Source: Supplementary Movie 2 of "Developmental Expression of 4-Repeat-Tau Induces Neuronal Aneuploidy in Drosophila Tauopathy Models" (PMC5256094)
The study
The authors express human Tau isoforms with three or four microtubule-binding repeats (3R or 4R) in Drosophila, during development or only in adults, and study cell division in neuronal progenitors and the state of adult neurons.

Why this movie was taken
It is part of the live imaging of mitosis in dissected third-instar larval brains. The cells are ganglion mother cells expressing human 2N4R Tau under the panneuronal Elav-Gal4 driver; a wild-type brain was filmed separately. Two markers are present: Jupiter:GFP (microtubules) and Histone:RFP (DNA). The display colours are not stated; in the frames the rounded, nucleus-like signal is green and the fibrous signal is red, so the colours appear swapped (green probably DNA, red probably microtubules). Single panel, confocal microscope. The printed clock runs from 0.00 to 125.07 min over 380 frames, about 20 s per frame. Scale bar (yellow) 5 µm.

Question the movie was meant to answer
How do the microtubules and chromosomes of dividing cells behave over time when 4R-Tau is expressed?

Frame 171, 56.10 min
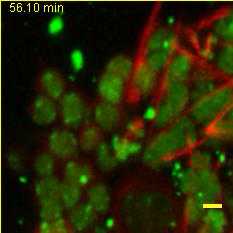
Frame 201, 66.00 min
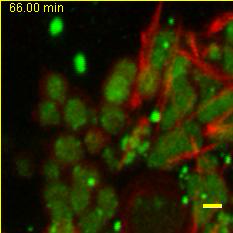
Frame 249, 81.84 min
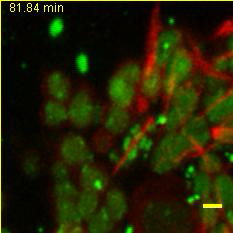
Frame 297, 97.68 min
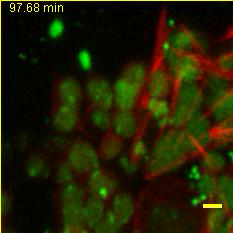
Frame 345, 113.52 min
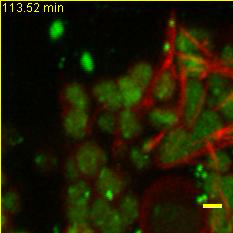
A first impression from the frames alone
A GMC spindle extends to a needle about three times normal length before anaphase. Seen: from about 71 to 90 min Jupiter forms one straight strand only 1-2 µm wide and about 17-18 µm long. Clumps flank its middle without forming a plate, and its far part runs several µm beyond them. The notes measure wild-type GMC spindles at about 5 µm. Inference: this is more than late pole separation. Steady-state length control seems to be lost before anaphase, perhaps because bundled microtubules depolymerise less at the poles. The rod is also roughly parallel to neighbouring neurite-like bundles, so cell elongation or confinement between them could contribute.

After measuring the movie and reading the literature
One Tau-arrested spindle grows one-sidedly into a needle
In one fly brain cell carrying extra human Tau protein, a stalled, apparently one-ended division spindle slowly gained a second arm through the chromosomes, looked like a straight needle about three times the normal length before the chromosomes separated, and then buckled.

What could not be tested comes first: the movie has one plane, no centrosome or membrane marker and no flux measurement, and no wild-type cell arrested for as long exists in the set. All of what follows concerns one cell.

A wild-type ganglion mother cell builds a small spindle; two in Movie 1 measure 5.8-6.2 µm. The cell here expresses human 4R-Tau and starts already in mitosis, with one microtubule cone and chromosomes at its far end, called monopolar in the legend.

The reported needle is real. From about 57 min microtubules appear beyond the chromosomes, and at 71-90 min they form one straight rod, 16 growing to about 20 µm in projection. That is about 3.3 times wild type and 2-3 times three Tau cells in Movie 3 (6.8-9.5 µm), none of which has a needle. The chromosomes flank it without a plate until about frame 275, so the length precedes anaphase.

The growth is one-sided: chromosomes stay 8-11 µm from the upper tip while the part beyond them grows from 1-2 to about 7 µm. Thus the needle is mainly a late second arm on an already overlong first one, rather than a balanced spindle. Jupiter on the rod rises from 23,500 to 40,200 at roughly level signal per micrometre, favouring net gain over stretching, though an arm tilting into focus would also raise it. Neighbours do not move apart.

Some measurements count against a simple story. Length dips near 69 and 89 min, early lengths differ between methods (13.9 against 9.3 µm at frame 150), signal per micrometre falls about 10% at the end, and the cone was only 6-7 µm by hand points in the first 40 min, so the first arm also lengthened.

The rod belongs to this cell: chromosomes travel to both ends at 91-93.4 min, then the rod bends at 93.7 min and becomes a link between unequal DNA masses. Compression by a shrinking or dividing cell is a guess. Cell elongation may permit the length, as in embryos.

The paper reports this movie's monopolar spindle, delay and unequal segregation; Figs 4 and 5 and Sup Fig. 3 measure no spindle length. Tau-induced monopolarity with kinesin-5 loss is known. New here is the needle's one-sided origin in a single cell; its cause, including the proposed loss of depolymerisation, is untested.

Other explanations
(1) Spindle fills an elongated or squeezed cell, 22% as main cause: spindle length follows cell long axis in fly embryo epithelium. For: narrow space among bundles, buckling at exit. Against: landmarks do not spread; embryo spindles plateau at about 11 µm. Cell outline not seen, so not excluded. (2) The second arm already existed out of plane and tilted into focus, 18%. For: single plane, slow change, dips in length; rising summed signal is also what a tilt would give. Against: sharp tip advancing over about 30 min while the upper arm stays in focus. Not excluded. (3) Part of the rod is a neighbour's neurite, 3%: DNA moves along it to both ends and the whole rod bends as one. (4) Slow anaphase B, 2%: clumps stay together until about frame 275, then separate in 2-3 min. Modifier: a wrong scale bar would change absolute length only. Long ex vivo imaging or light damage could contribute; there is no arrested wild-type control.

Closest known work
Nearest opened: PMC4833329 (passages by keyword): excess human Tau in fly wing disc gives monopolar spindles and arrest, and less Klp61F on spindle microtubules. Same perturbation and starting state; fixed tissue. What is left as new is the late second arm, the overlong needle and its buckling, in one live cell. PMC11165716 (passages opened): spindle length scales with cell long axis, plateau about 11 µm; other tissue, no Tau. Abstract only: PMC4154291, KLP10A reduction gives elongated oocyte spindles, different cause; PMC6765184, kinesin-8 limits pre-anaphase elongation in fission yeast; PMC4290452, slender fission-yeast anaphase B spindle under compression; PMC12871229, bundling and motors organise spindles. From memory only, not retrieved: overlong spindles on Klp67A loss and monastral bipolar spindles in fly cells.

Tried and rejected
First automatic line fit jumped to neighbouring bundles (frames 165-171) and was replaced by a hand-seeded fit. LoG nuclear sizing as a scale check hit its smallest size and told nothing. Boosted red channel gave no trustworthy cell outline. Simple tissue stretch, saturation and bleaching do not explain the growth. Searches 25-27, 30-32, 34-36 found no Tau-linked overlong spindle; they match titles and abstracts only.

